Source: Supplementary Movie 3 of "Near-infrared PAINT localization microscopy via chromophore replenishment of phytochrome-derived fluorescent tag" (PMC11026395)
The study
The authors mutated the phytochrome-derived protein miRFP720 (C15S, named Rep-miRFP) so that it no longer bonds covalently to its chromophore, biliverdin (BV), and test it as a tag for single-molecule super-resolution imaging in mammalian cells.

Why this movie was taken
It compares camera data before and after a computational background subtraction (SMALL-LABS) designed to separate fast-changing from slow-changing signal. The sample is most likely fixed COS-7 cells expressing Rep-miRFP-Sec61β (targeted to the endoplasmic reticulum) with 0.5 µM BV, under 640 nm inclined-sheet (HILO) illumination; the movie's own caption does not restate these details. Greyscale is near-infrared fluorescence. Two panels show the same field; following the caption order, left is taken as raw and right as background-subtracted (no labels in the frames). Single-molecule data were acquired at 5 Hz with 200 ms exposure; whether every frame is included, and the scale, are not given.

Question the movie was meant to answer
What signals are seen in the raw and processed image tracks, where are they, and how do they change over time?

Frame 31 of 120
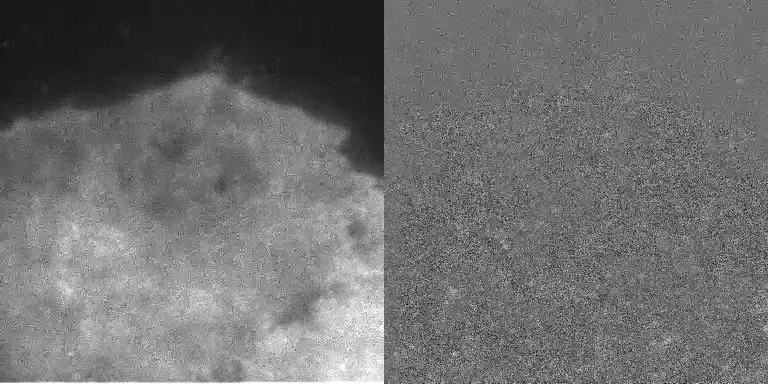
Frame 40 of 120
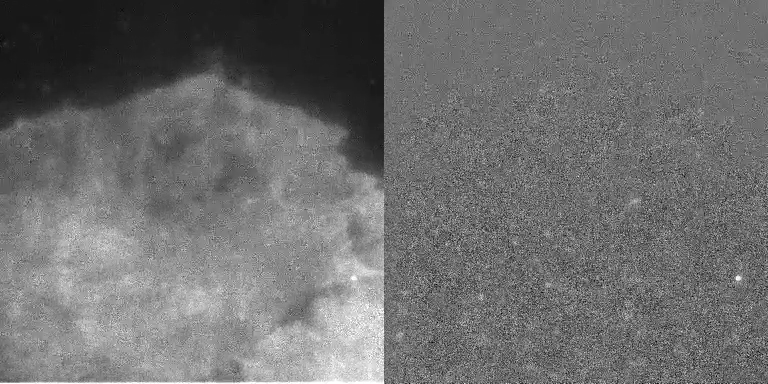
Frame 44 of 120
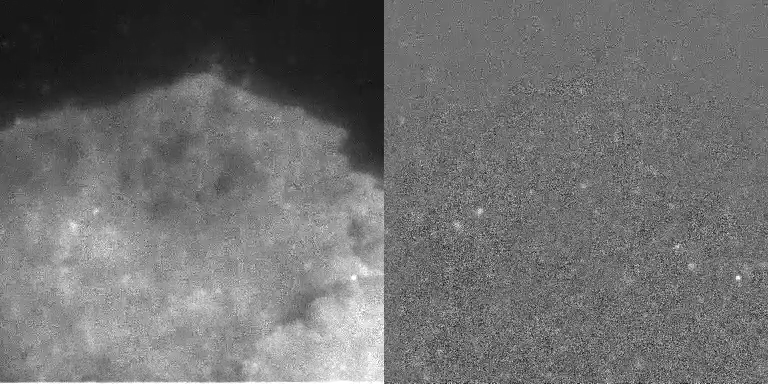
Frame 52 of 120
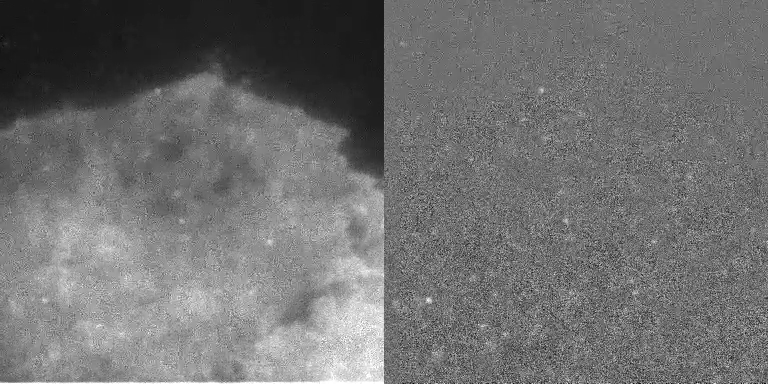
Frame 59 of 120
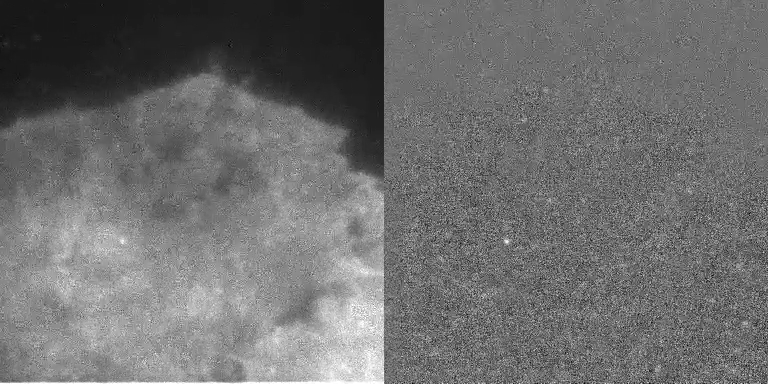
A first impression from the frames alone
One site lights in three separate episodes at the same place. Seen: the spot lies at the same place at frames 35, 52 and 58, and the notes give episodes at 32-36, 49-53 and 56-58. One dark gap is about 2.4 s and the other about 0.4 s, if no frames were skipped. Known: a noncovalent tag could re-emit after blinking or after taking up fresh biliverdin. Inference: two such different gaps at one site could reflect two dark processes, a fast one (blinking) and a slower one (a deeper dark state or exchange). This site comes closest to what the tag was designed to do, but the movie cannot show which process acted.

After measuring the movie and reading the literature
One glowing spot relit twice, cause untested
In a near-infrared single-molecule movie, one spot switched on three times at the same place within about five seconds; the short pause fits ordinary blinking, the cause of the longer pause cannot be told, and one spot cannot show two dark processes.

The decisive tests come first. Biliverdin titration, the covalent parent protein and an untransfected cell under the same imaging are not in the paper's movies, so the cause of relighting is untested here.

The spot itself is real. At one place in the lower-left cytoplasm, light appears in frames 32-36, 49-53 and 56-58 and in no other frame. It is in the raw panel as well as the subtracted one. The first two episodes coincide to 0.14 px with similar brightness. The third is about a quarter dimmer and about 0.5 px from the first, near two empirical localisation errors. The field does not drift. The gaps are 12 and 2 frames, or 2.4 and 0.4 s if the clip runs at 5 Hz.

The short gap fits blinking. Leaving this site out, 7 same-site pairs among 414 in-cell bursts relight after 1-3 frames with a verified dark frame, against at most 0.42 by chance. Direct measurement at 234 strong bursts gives 4 against 0.28. Dim spots outside the cell relight too, so this need not be a property of the tag.

The long gap has no such backing. At 4-12 frames direct measurement gives 0 against 1.27 expected, while linked pairs give 3 against 0.7. One molecule remains likely from position and brightness, but blinking, exchange and a second close tag are all open. Linked pairs at 13-30 frames also exceed chance (6 against 1.3-1.75), which close tags or slower dark states could explain. Counted over all gaps, bright sites relight no more than shifted positions do.

Exchange at the published 0.026 per second would give a gap of 2.4 s or less about 6% of the time, and predicts about 35 returns beyond 30 frames. One was measured, against 4.2 by chance. That rate was an ensemble recovery in the dark in HeLa cells, and my detection correction is optimistic, so exchange is disfavoured and not excluded.

The claim of two dark processes is not supported: two draws from one exponential differ six-fold or more 29% of the time.

No other movie gives a clean repeat. Movie 1's strongest site is continuous dim emission, and Movie 2 cannot test the question. The paper shows ensemble renewal and steady counts, with no single-site trace. Repeated blinking of one fluorophore with broad dark times is documented for other probes (PMC7536177). What is left is one example in a new tag.

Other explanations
1. BV exchange made the 2.4 s gap (about 20%).
- For: the tag's design; not excluded.
- Against: published recovery at 0.5 µM is 0.026 /s (Fig. 2d), so P(gap ≤2.4 s) is about 6% and P(≤0.4-0.6 s) about 1-1.5%. At that rate about 35 long-gap (>30 frames) returns are predicted for 237 strong bursts after the 79% detection correction; 1 was measured at z>5.5, 5 at z>4.5, both at or below chance (4.2 and 8.6). Caveats: the rate was measured in the dark, as an ensemble, in HeLa; the 79% comes from amplitudes of already detected bursts, so it is an upper estimate.

2. Two or more close tags (about 25%).
- For: dense Sec61β labelling, episode 3 dimmer and shifted about 0.5 px; linked pairs at 13-30 frames are 6 against 1.3-1.75 (p=0.009), which sub-resolution clusters could give.
- Against: episodes 1 and 2 agree to 0.14 px; local chance using neighbours 3-6 px away is still only 0.5 pairs movie-wide at 4-12 frames. Tighter clusters are not covered.

3. Non-tag BV-binding emitter: not excluded, and separate from the gap mechanism. Dim relighting spots also occur outside the cell (7 pairs at 1-3 frames against 0.14 among 167 bursts), so short-gap relighting is not specific to the tag; these are far dimmer, and some of it may be compression.

4. Compression or subtraction artefact (about 2%): present in both panels and noise changes each frame. MP4 freezing is visible only in the dark raw area, so gap edges carry about one frame of doubt.

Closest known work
PMC7536177 (nearest; opened at passages): single fluorophores blink repeatedly at one site; mEOS3.2 has on average 3.05 gaps per trace and median off-time 3 frames, PS-CFP2 median 8 frames with an extended tail. Broad dark times at one site are therefore ordinary. What is left as new: only that it is seen with a noncovalent phytochrome tag, in one site.

PMC11026395 (source, opened): same tag, ensemble renewal, no single-site kinetics.

PMC6959352 (opened at passages): UnaG switched off by bilirubin photo-oxidation and on by fresh bilirubin at 0.12 per µM per s; ensemble rates in the passages read.

PMC8093618 (opened at passages): eUnaG duty cycle and ligand-controlled switching; no same-site dark times in the passages read.

PMC10730883 (opened at passages): miRFP720 photoconversion, ensemble, with a suggestion of metastable dark states.

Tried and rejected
- Drift or misregistration: rejected, 0.06 px or less (a check failed on a library argument).
- Two-exponential claim from this site: rejected, the gap ratio is uninformative.
- Movie-wide support for seconds-long blinks: tested leaving the site out, and NOT found by direct measurement (0 against 1.27 at 4-12 frames); only linked pairs hint at it (3 against 0.7).
- Total relights per bright site: no excess over shifted positions (0.068 against 0.069). This goes against a general relighting claim; only 1-3-frame gaps are enriched.
- Linked pairs at 1-3 frames: 19, of which only 8 have a truly dark frame; the rest discarded as threshold flicker.
- Outside-cell control: cannot be matched in brightness (15 of 403 bursts above 45 grey lie outside), and its dim spots also relight.
- Movie 1 replication: rejected as clean support.
- My first statement of a weak excess up to 30 frames by direct measurement is withdrawn: 30% or more of shifted controls match it.

